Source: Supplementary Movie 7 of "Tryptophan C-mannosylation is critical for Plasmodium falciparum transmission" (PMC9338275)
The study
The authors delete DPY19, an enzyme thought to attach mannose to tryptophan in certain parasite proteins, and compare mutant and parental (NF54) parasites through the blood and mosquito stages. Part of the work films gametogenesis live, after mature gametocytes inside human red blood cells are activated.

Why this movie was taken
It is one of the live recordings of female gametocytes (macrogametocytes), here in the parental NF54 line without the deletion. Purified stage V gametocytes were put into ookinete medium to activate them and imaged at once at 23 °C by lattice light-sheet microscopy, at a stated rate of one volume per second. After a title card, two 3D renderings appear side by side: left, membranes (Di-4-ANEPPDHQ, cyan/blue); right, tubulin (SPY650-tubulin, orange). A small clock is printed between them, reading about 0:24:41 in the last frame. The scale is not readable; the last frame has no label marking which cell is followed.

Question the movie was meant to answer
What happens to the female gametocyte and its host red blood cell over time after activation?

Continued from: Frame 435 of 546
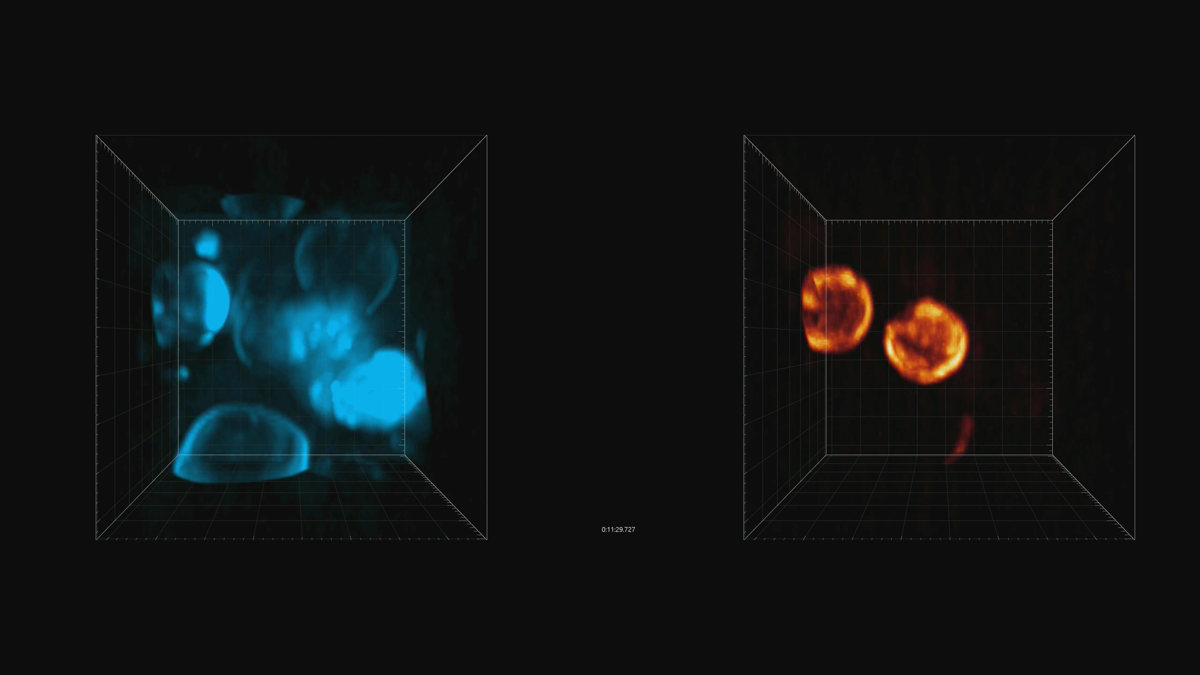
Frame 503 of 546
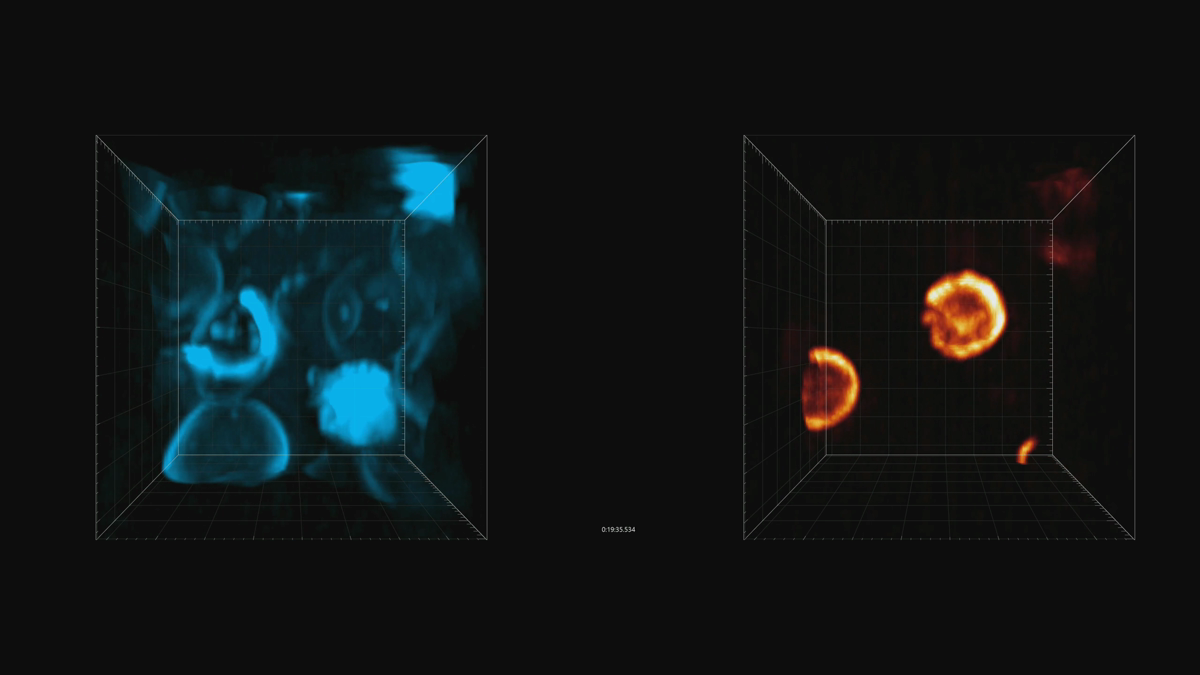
The female stays rounded inside a thin membrane outline for most of this interval, while the second gametocyte sheds its membrane cap. From about 12:47 to 18:16, once the membrane-rich neighbour clears her, a faint Di-4-ANEPPDHQ outline matches her SPY650-tubulin edge and travels with her. It carries a small bead, probably the earlier fold or a bleb, and neither gapes nor is left behind.

The second gametocyte carries its bright cap on one side at 12:47. Between about 14:05 and 14:47 the cell moves out of the cap, which remains joined to its upper edge and then spreads into the thick cup with small bodies inside. The parasite is left with a faint outline no stronger than the labelled female's. This is probably egress, at least partial, with the red cell membrane peeled back. It also warns that a thin outline can be the parasite's own surface, so hers alone does not prove an intact host membrane. What sets her apart is that no cap forms and no membrane is shed.

By 19:35 nested membrane profiles overlap one side of her without matching her cortex; this is probably a passing ghost or debris, not egress.

Her tubulin crescent and hollow recur as she turns, without bulk loss of cortical microtubules.

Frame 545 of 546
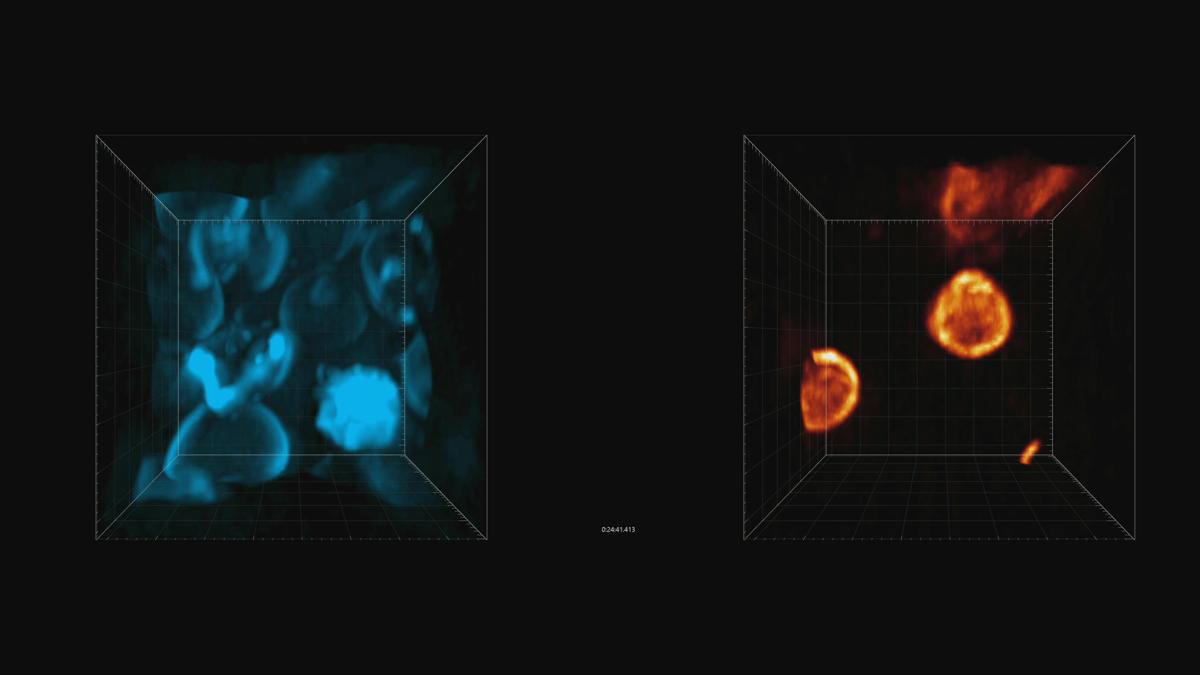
The female ends the recording rounded and without visible egress, about nineteen minutes after becoming nearly spherical, so activation has reshaped her without visibly freeing her. From about 21:40 parts of a faint, close-fitting Di-4-ANEPPDHQ outline can again be matched to her tubulin cortex between passing membranes, and they persist at 24:41. No cap or shed envelope appears, so her outline was probably obscured at 19:35, not lost. Unresolved pores, or a broken vacuole membrane beneath it, remain possible, and part of this outline may be her own surface.

Her cortical SPY650-tubulin stays strong. Its notches and barrel-shaped profile give way to nearly continuous rings as she turns, which argues against progressive fraying of the corset.

The membrane cup changes from U to V independently of her while one end stays against the second gametocyte, like an opened red cell membrane still tethered to it. Blurred tubulin spreading at the volume's far edge could be another parasite or male gametes.

Because she is NF54, losing DPY19 is not needed for this failure. Her neighbour's probable egress, under the same temperature, light and dyes, makes a general block by these conditions unlikely. Variation in maturity or health between cells is a better guess, though one cell cannot distinguish delay from arrest.

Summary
A female gametocyte of *P. falciparum* sits inside a vacuole membrane and a red cell membrane. In other work, activation triggers cGMP and calcium signalling. She then rounds up and discharges egress vesicles, and the vacuole and red cell membranes open in turn, the latter at a single point (PMC4194377).

Here, she drifted into view at 1:24-1:48 and was an 8.4 by 3.3 µm spindle with strong cortical SPY650-tubulin. She shortened slightly before 3:00, rounded mainly between 3:30 and 5:24, and lost her last blunt corners by about 8:00. Surplus membrane formed a fold beside her as she shortened. She then stayed a sphere about 4.5-5 µm across until 24:41, turning and drifting with her neighbours. The separated channels replay the same recording; in them, a thin Di-4-ANEPPDHQ outline reshapes and travels with her, without forming a cap or being shed. Neighbours obscured it around 11:29 and 19:35. Her cortical tubulin never cleared, although gaps in it came and went as she turned.

A second, unlabelled gametocyte did something different. Its bright, complete envelope at 8:24-9:42 had become a one-sided cap by 11:29. The cap came away between about 14:05 and 14:47 and opened into a flexible cup that stayed against the parasite's edge. This was probably egress.

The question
The movie answers this for one female that fails. After activation she changes shape but does not visibly leave her host cell for about nineteen minutes after becoming nearly spherical. Rounding is clear in frames 111-139. The absence of egress is labelled from about frame 191, and no membrane cap or shed envelope appears on her in frames 191-295 or, with the channels separated, frames 367-545.

The second gametocyte shows what membrane opening probably looks like in the same field (frames 175-247; separated channels, frames 409-503). In the authors' companion movie of an NF54 female that egresses, she is round before 3:00, membrane gathers on one side at the label "Egress" near 9:36, and a thin outline and cortical tubulin remain afterwards.

A thin outline alone therefore does not prove that the labelled female's red cell membrane is intact; the authors' label, and the lack of any cap or shedding, carry the conclusion. The frames do not resolve vacuole from red cell membrane, exclude small pores, or distinguish delay from arrest. One failed NF54 cell does show that such failure does not require loss of DPY19.

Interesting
1. Cortical tubulin outlasts both rounding and, in the neighbour and the companion movie, membrane opening. Releasing the elongated shape may need only detachment or splitting of the corset. I am confident that the signal persists, less so of the mechanism, since fixed, unprobed cells show microtubules degrading within minutes (PMC8789139) and the taxane-based probe may stabilise them. Fixing unlabelled females at set times for expansion microscopy would test this.

2. Two rounded gametocytes in one field apparently had different fates. Shared temperature, light and dyes therefore did not block egress in every cell, and in other work egress is normally complete 10-15 minutes after induction at 25 °C (PMC4194377). The difference may lie in maturity, health or vesicle discharge. I am fairly confident that the second opened its membrane, but it was cut by the imaged volume and its sex is not labelled. Scoring many females with separate vacuole and red cell membrane markers would show where the failures stop.

3. Curved tubulin filaments passed at about 14:05-14:53 and 15:47, while a short rod remained near the membrane-rich cell to the end. They may be a motile male gamete and a tethered or broken axoneme. I am moderately sure about the first, unsure about the second. Faster imaging with DNA and axoneme markers would tell.

